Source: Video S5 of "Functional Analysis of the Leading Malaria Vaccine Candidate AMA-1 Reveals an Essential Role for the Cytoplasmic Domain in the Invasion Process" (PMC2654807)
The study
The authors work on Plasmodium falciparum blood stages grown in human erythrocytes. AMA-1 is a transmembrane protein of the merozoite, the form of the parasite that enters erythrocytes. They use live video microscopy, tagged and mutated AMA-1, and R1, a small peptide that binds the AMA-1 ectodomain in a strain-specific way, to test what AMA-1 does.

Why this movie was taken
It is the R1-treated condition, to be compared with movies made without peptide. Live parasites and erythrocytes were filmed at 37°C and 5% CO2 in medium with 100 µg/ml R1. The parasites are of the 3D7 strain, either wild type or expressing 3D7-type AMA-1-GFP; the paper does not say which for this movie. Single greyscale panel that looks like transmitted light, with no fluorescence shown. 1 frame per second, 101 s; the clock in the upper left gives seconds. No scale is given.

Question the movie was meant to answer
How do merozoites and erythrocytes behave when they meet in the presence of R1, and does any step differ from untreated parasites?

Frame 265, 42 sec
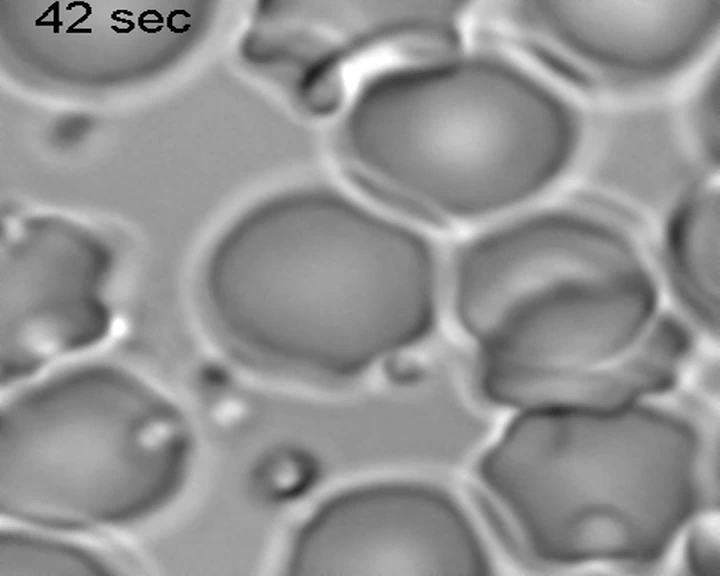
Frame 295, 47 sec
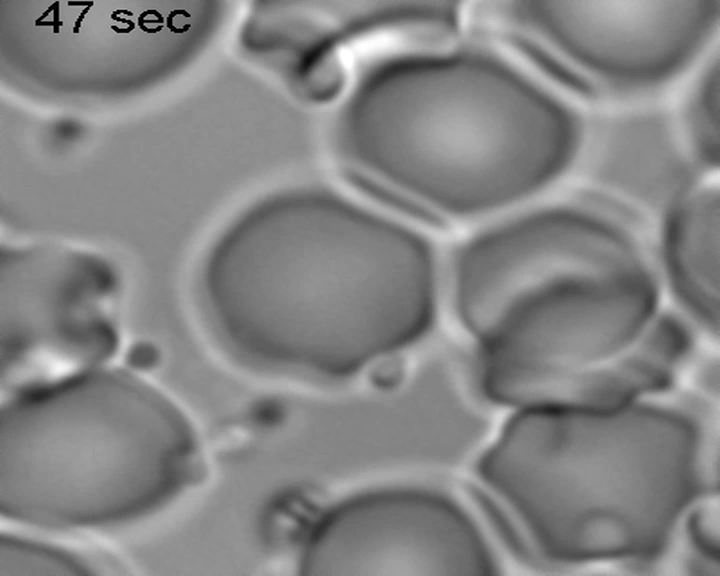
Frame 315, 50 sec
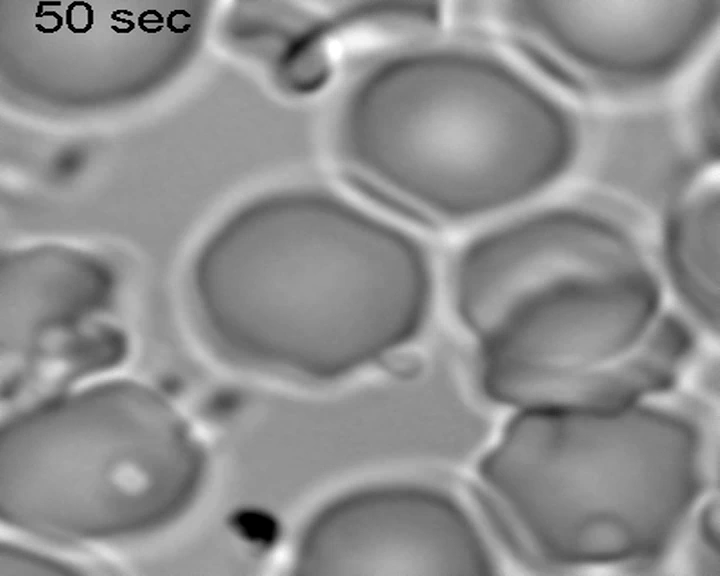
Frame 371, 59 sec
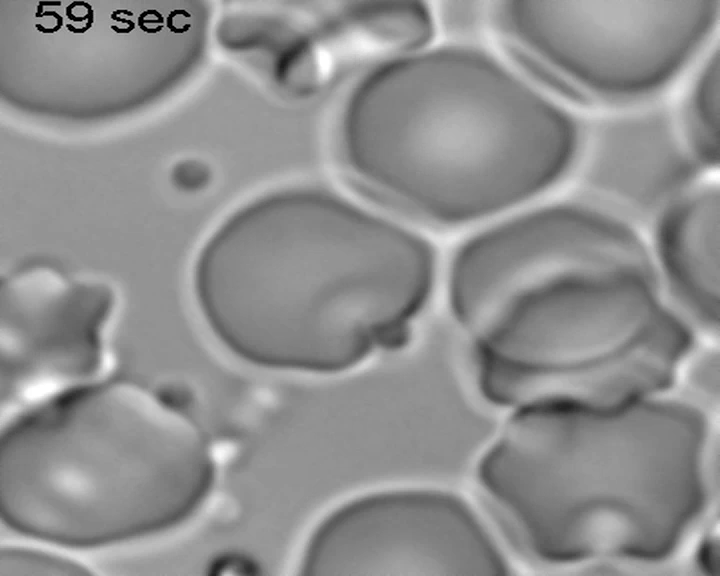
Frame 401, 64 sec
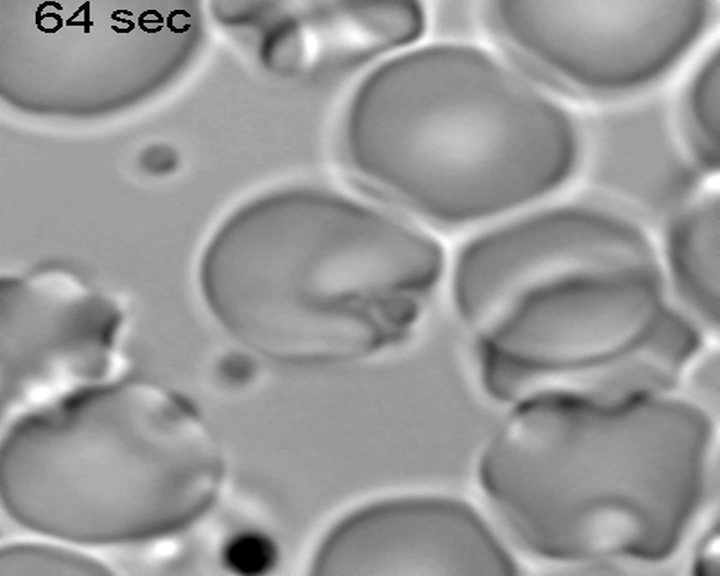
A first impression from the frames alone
A quiet hold of more than 15 s, apparently with the narrow end inward, precedes sudden strong buckling. Seen: the merozoite sits in a shallow notch from about 42 s to 58 s, then the rim becomes a deep cleft within about one second and folds spread by 63-64 s. Established: strong deformation normally comes early, before reorientation and junction formation. Inference: here the order looks reversed, with quiet and possibly apical contact first. The trigger could be delayed secretion or motor activation, a new grip, or repeated attempts because the AMA-1 step fails. Focus shifts near 59 s, but the outline itself changes.

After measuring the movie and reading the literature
Blocked malaria parasite pauses, then buckles red cell
One malaria parasite treated with a peptide that blocks its AMA-1 protein sits at the edge of a red blood cell for about 16 seconds, shifting slightly, and then the cell membrane suddenly folds around it without letting it in, an event the paper's authors themselves show and describe.

No test here can show the cause: the movie has no marker for the apex, calcium, secretion or motor, and there are too few events to compare delays. What follows is one event, well seen.

A merozoite is visible at the lower right rim of a smooth erythrocyte from about 36 s, as the dark residual body moves off, and stays in a shallow notch until 58 s. At 59 s the rim has indented beside it. The cleft deepens over two seconds and folds radiate across the cell by 63-64 s. The parasite stays outside to the end. 

Focus changes at 59 s: one control cell's template match also falls, to 0.68, and simple frame differencing does not isolate the event. But the site falls from a mean of 0.94 to 0.5-0.7 and stays low, the upper-right neighbour holds at 0.95-0.98, and the folds persist, so the change is real.

The hold is not truly still. The merozoite turns from flat to more upright, slides along the rim near 50 s, goes out of focus at 53-55 s and returns. It is better called attachment and reorientation with little deformation of the host cell. What came before 36 s is hidden.

Is the order reversed by R1? The evidence says no. In the one untreated invasion that could be followed, the merozoite also rests on the rim for about 14 s, side-on then upright, before smooth entry. Here the wait is 17-23 s. In Video S7, also with R1, both cells fold around a merozoite, but one after only about 6 s at the rim and the other gradually. So the long pause with sudden buckling occurs in 1 of 3 R1 events, while folding without visible entry occurs in 3 of 3. The likeliest account, inferred, is that the parasite's motor engages after reorientation, and with AMA-1 blocked the push folds the membrane instead of driving entry. Ordinary late deformation remains possible; Weiss and colleagues (2015) scored deformation under R1 as similar to untreated.

All of this is in the source paper. The legend of Video S6, a section of this movie, says that strong force follows apical attachment and a short period with no apparent movement. Figure 2C and Figure S5 print this exact event second by second, and the text attributes the forward movement to triggered motor proteins. Only the question of delay is open, and these movies give it little support. The finding is real but already reported.

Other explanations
1. Ordinary strong deformation that began late, not specific to R1 (about 25%). For: Weiss 2015 finds R1 deformation scores similar to untreated and notes that deformation can come in waves; timing is variable over 3 R1 events; the body changes orientation during the hold. Against: the one untreated invasion followed shows no such cleft.
2. Merozoite only lying nearby until 58 s (under 7%). For: displaced at 50-52 s, out of focus at 53-55 s. Against: stays at the same notch through drift while other free merozoites wander off.
3. Focus artefact (under 2%). For: focus shift at 59 s and the fall in one control cell. Against: cleft and folds persist to 101 s; the upper-right neighbour is stable.
4. Whole-cell shape change such as early echinocytosis (under 3%). Against: the indentation starts at the merozoite and radiates from it.

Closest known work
PMC2654807 (source; opened, passages): the same event, order and motor interpretation; nothing of the observation is left as new. PMC4344246 (Weiss 2015; opened, passages): R1 merozoites deform erythrocytes with scores like untreated; RON2 peptide-treated ones appear to embed but do not become rings; untreated pre-invasion averages 9-13 s. It differs in scoring populations; the passages read give no reorientation-to-force delay under R1. PMC3380929, PMC4208761, PMC4732298: openings only, AMA1-RON2 structure or localisation.

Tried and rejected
Registered frame difference: did not isolate the 59 s event from drift and focus noise. Fixed-centre radial kymographs: confounded by drift and by the residual body at 30-40 s; not used. Template match: supports a lasting change at the site, but one control cell also falls at 59 s. Abnormal delay under R1: untreated S2 shows about 14 s of quiet contact before entry, and the three R1 events vary. Reversed order of steps: not supported.

